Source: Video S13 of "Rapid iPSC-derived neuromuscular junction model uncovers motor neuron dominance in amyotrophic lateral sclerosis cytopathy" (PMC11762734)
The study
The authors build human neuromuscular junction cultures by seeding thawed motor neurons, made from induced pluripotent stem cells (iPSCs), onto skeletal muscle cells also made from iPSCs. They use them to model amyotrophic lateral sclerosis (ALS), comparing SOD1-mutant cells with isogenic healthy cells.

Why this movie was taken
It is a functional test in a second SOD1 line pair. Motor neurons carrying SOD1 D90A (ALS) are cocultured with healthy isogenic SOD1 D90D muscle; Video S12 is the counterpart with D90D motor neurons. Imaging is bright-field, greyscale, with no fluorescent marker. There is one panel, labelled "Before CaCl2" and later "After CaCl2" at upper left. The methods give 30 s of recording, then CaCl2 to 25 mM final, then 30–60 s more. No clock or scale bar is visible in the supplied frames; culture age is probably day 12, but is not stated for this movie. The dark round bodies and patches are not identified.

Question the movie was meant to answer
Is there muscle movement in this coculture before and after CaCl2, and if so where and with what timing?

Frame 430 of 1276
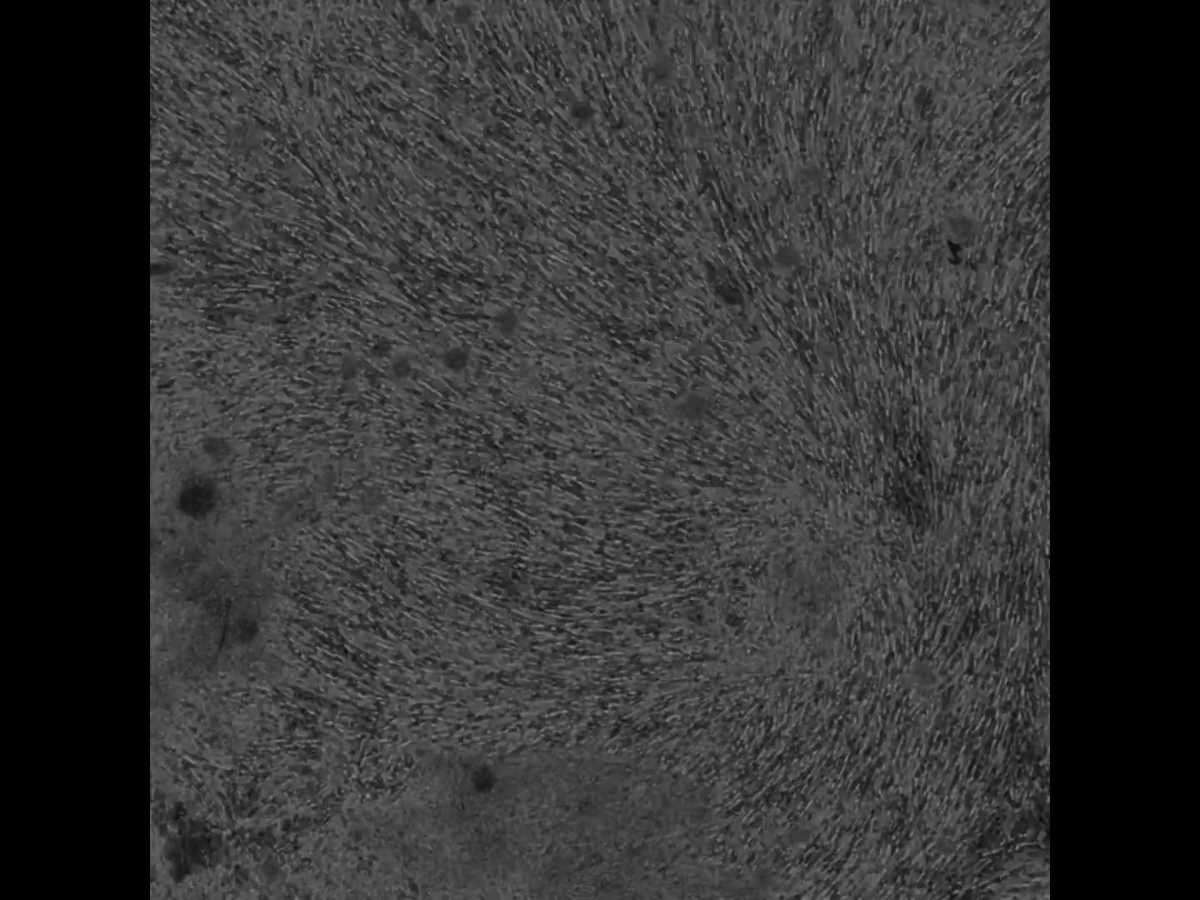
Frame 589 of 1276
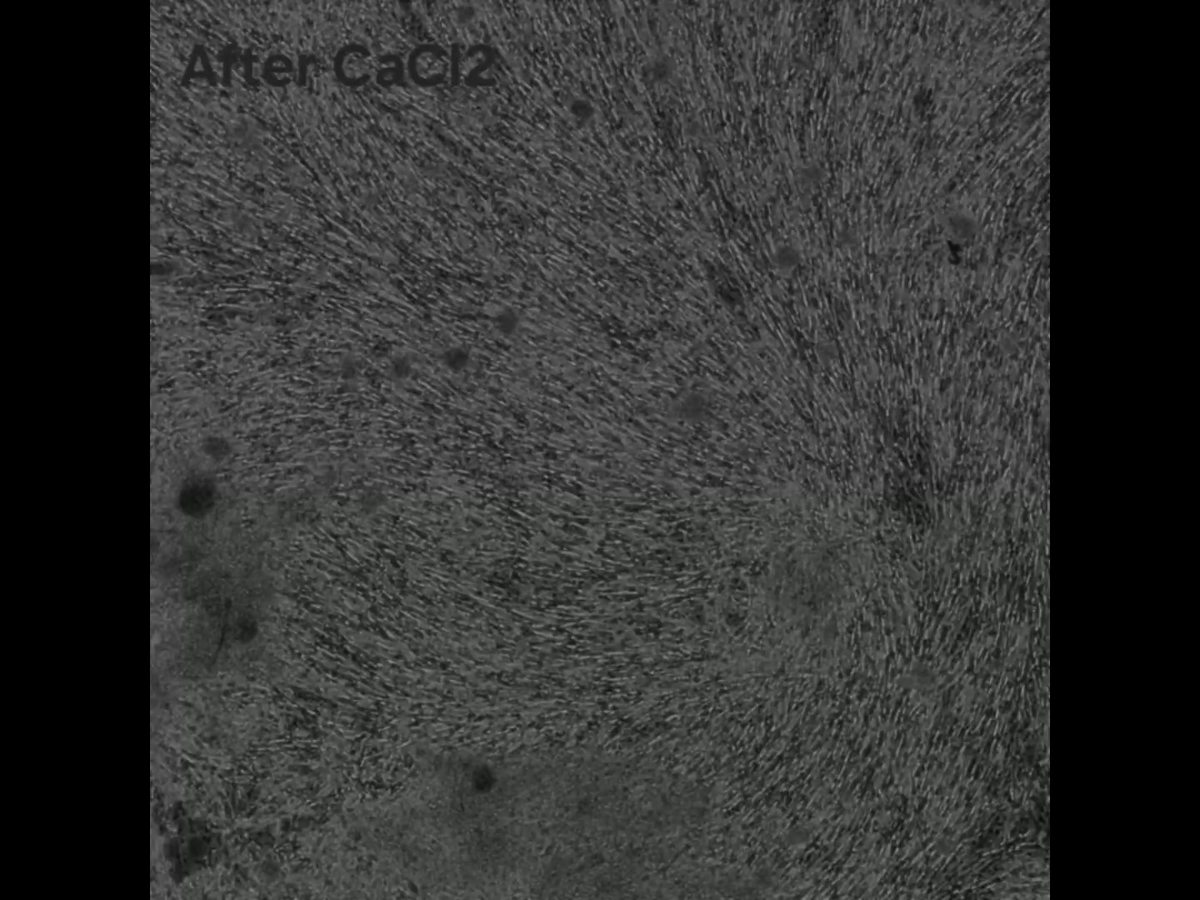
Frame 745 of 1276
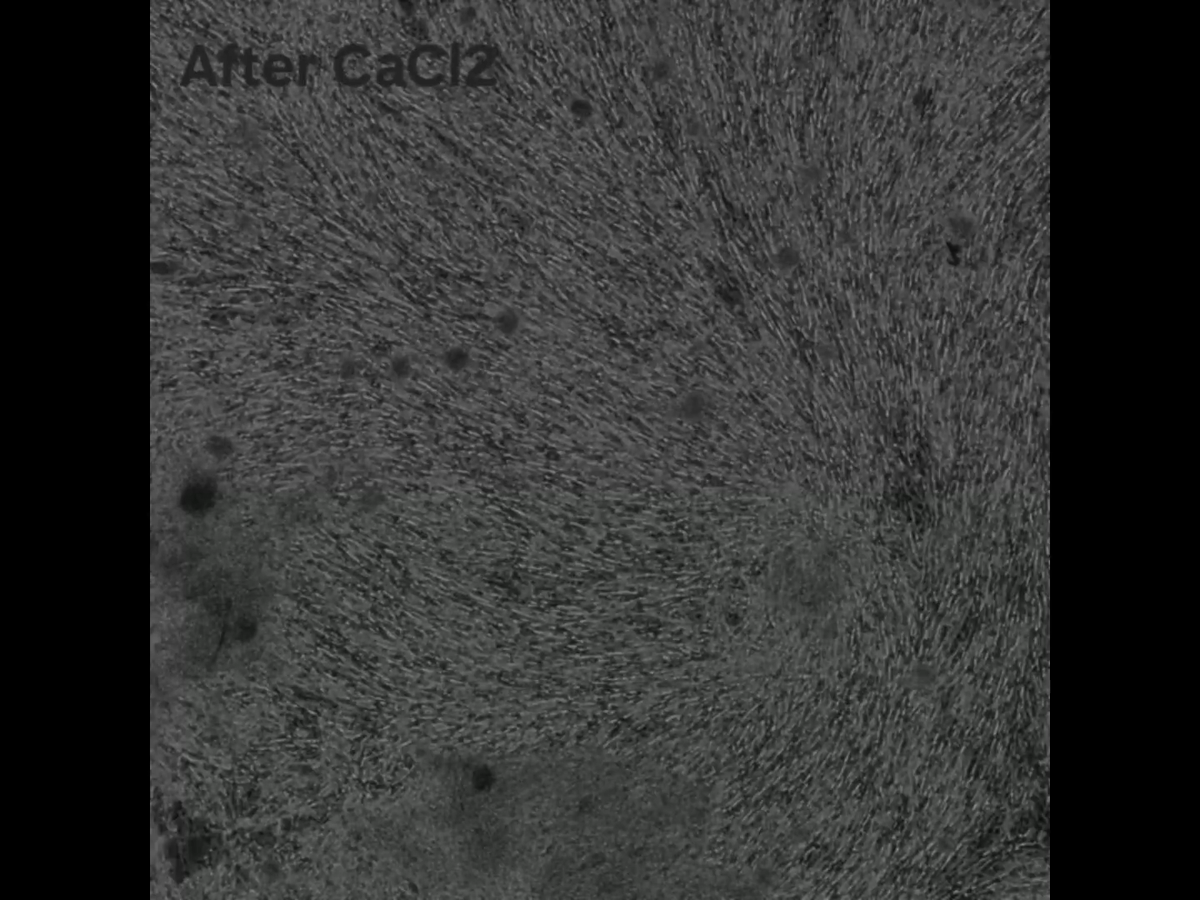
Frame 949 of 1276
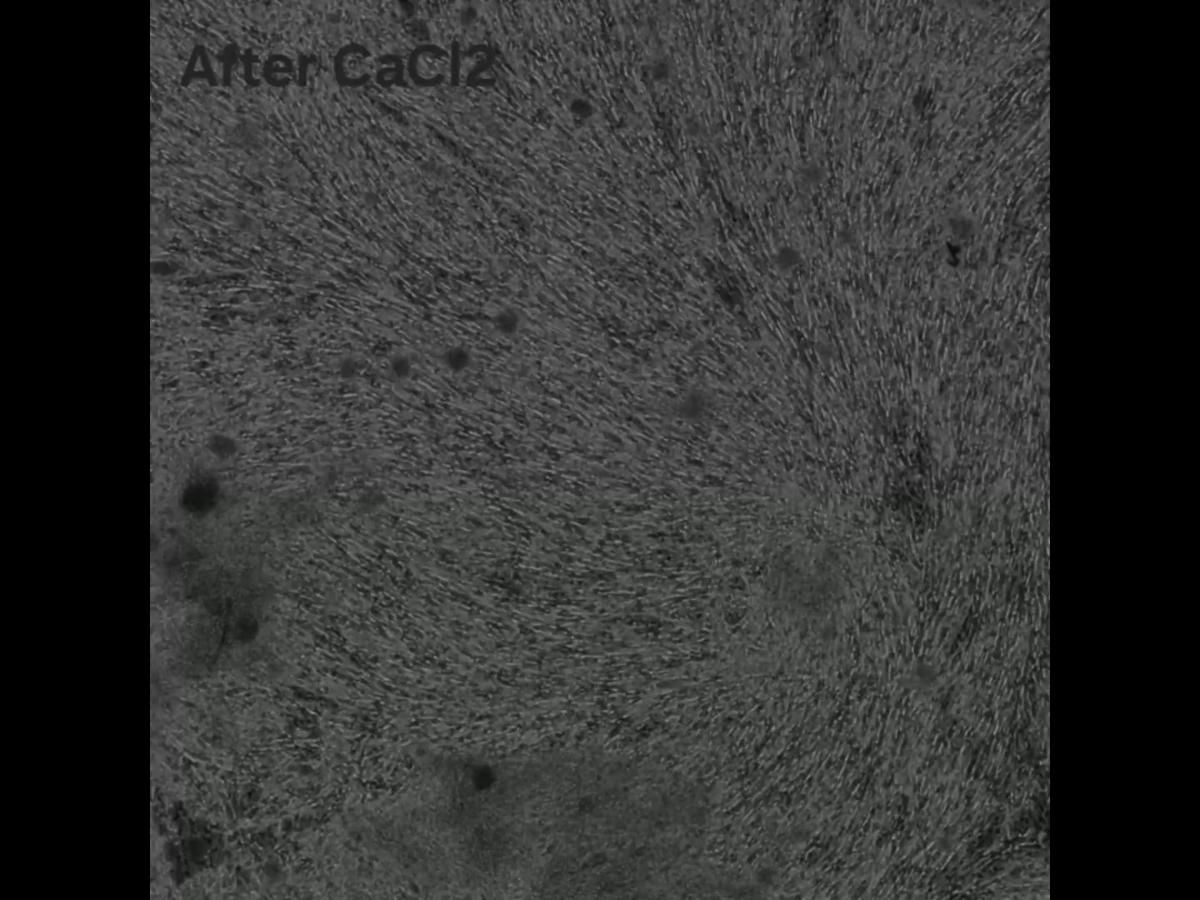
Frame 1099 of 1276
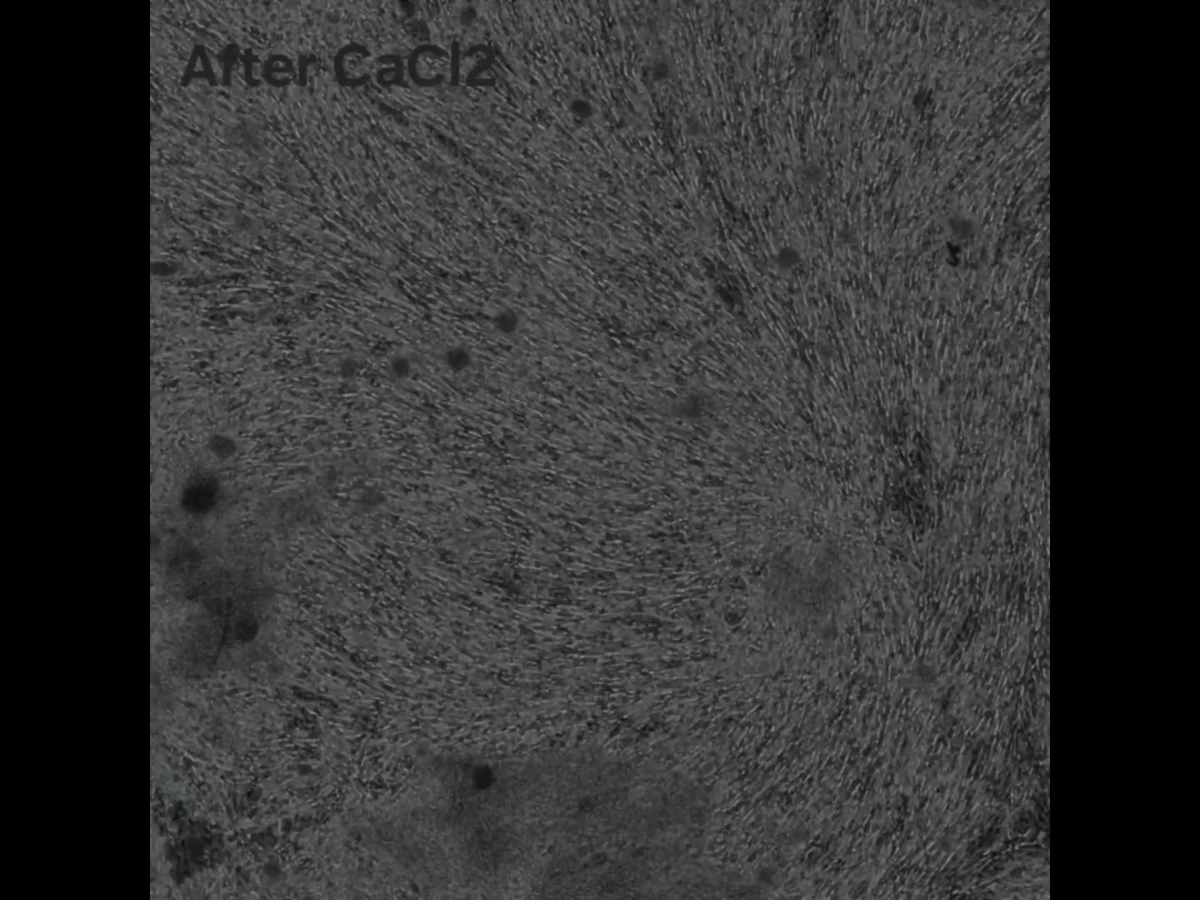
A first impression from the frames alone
Healthy muscle stays largely still under D90A neurons in high calcium, unlike the D90D coculture. No twitch and no tear appears after CaCl2 here, whereas the earlier notes record the D90D counterpart contracting across the view and tearing. Both are the same kind of muscle, so the size of response differs with neuron genotype. Onset is nevertheless similar, some 200 frames after the disturbance begins. A similar delay with a very different size would fit a shared calcium-arrival step followed by fewer recruited fibres. That is inference from one culture of each.

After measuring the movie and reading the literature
Calcium barely moves muscle under D90A neurons
In the one movie of each kind, muscle with ALS-mutant (D90A) motor neurons only shifts slightly and slowly at one edge after calcium, while muscle with healthy neurons contracts across the view and tears; the paper already reports this difference, and the proposed shared delay failed a matched test.

Two points go against the finding. The shared delay failed a matched test, and the tests that would tie the difference to neuron genotype (direct muscle stimulation, receptor block on this pair, metered CaCl2, replicate movies) cannot be run from these files.

What is seen is a difference in size, in one movie of each kind. After CaCl2 the D90A culture (S13) moves hardly more than before: 0.3-1.1 % of block-steps exceed 0.15 px, against 0.2 % earlier. In the D90D culture (S12) 68-91 % do, against 0.0 %. At most 6.2 % of S13 blocks ever move more than 1.5 px; in S12 all do. S12 moves in reversing bursts and opens holes; S13 shows no bursts and no visible holes.

S13 is not motionless. A strip at the left edge slides about 6 px to the right from about frame 540 to 800-900 and partly returns. No block exceeds 1.5 px in the pre-CaCl2 control, but that side was already creeping by up to 1.3 px, more than the other three movies. Local shortening and passive pull cannot be told apart.

On timing, with one threshold S12 responds 162 frames after the disturbance begins and S13 after 315; from its end the delays are 8 and 240. S8 (G85G) takes 348 and S9 (G85R) 477 from the start. S8, S9 and S12 begin locally and spread, so these onsets are not stage shifts. The near-match of about 200 frames depends on choosing different criteria for the two movies. S9 eventually moves across the whole view, so near-stillness holds in 1 of 2 mutant movies.

The genotype reading is the paper's own. It says D90D cultures contract repeatedly (S12) and D90A cultures show almost no response (S13), plots the traces in Fig. 7G, and counts contractions in 19 and 30 ROIs from three replicates in Fig. 7H, with blinded scoring stated. It also reports less neuron volume and receptor. Weaker drive from D90A neurons is likely, but number and function are not separated, and 'fewer recruited fibres' is inference.

The nearest independent paper opened reports fewer contractions in human ALS organoids; another suggests strongly contracting myotubes may detach from stiff plastic.

Verdict: size difference confirmed in 1 versus 1 movie and already in the source paper; shared latency rejected; the slow edge shift is unreported as far as I read, of uncertain cause, and of low interest.

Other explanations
1. Fewer neurons rather than faulty ones (about 45 % as a contributor; sits inside the best explanation). For: MN volume 60 %; AChR/MN not significantly changed. Not separable here.
2. Culture-to-culture differences in muscle maturity, attachment or CaCl2 delivery as the main cause for this movie pair (about 30 %). For: one movie each; disturbance about 155 frames in S12 and 75 in S13. Against: paper's replicate ROI data agree.
3. The S13 left-edge shift is passive (settling, focus, or pull from outside the view) rather than contraction in view (about 50 %). For: it is at the image edge and that side crept before CaCl2. Against drift alone: larger than the control, mainly rightward, partly reverses.
4. Shared calcium-arrival delay with fewer recruited fibres, as the first reader proposed (about 5 %). Against: matched onsets differ, 162 versus 315 frames from start and 8 versus 240 from end; S8 and S9 are later still. Delivery was not metered, so arrival time itself is unmeasured.
5. Stage movement, splice or compression makes the difference (<2 %). Against: in S8, S9 and S12 the onset is local and spreads, with a median whole-field shift of only about 0-1.4 px against block displacements of 5-17 px.

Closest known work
Nearest: PMC11762734 (source, opened): same result for the same movies. Left as new: only the small slow S13 shift, the S12 tearing and the onset numbers, none of which is a mechanism.
PMC8346474 (opened, passages): human sensorimotor organoids; fewer spontaneous contractions in ALS lines, NMJ defects in isogenic pairs including SOD1 G85R; cites TDP-43 mutant neurons poorly entraining control muscle. Differs: both tissues mutant in the organoids, no CaCl2.
PMC11222430 (opened, passages): SOD1 D90A hiPSC muscle with altered evoked calcium; suggests strongly contracting cells may detach from stiff plastic, similar to the S12 tearing. Differs: mutant muscle, ACh.
PMC13759529 (opened, passages): FUS-ALS iPSC neurons with functional NMJ deficits on a chip. Differs: gene, stimulus.
PMC10487911, PMC7459299 (search openings only): ALS NMJ chips and SOD1 muscle.

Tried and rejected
Raw frame difference: dominated by liquid disturbance and compression refreshes. First flow run gave no output and was repeated for S12. Isolated 10 px maximum in S13 near frame 955: absent after median filtering, treated as a mismatch. Shared latency: tested with matched thresholds in 4 movies and rejected. Sudden onsets in S8 and S9 as stage shift: checked and rejected. Viewing S8/S9 with the frame viewer failed, so they were drawn by script. Contraction rate in seconds: not given, since frame rate is unstated and S12 has repeated frames. Not possible here: direct muscle stimulation, antagonist on D90A, metered delivery, replicate movies.

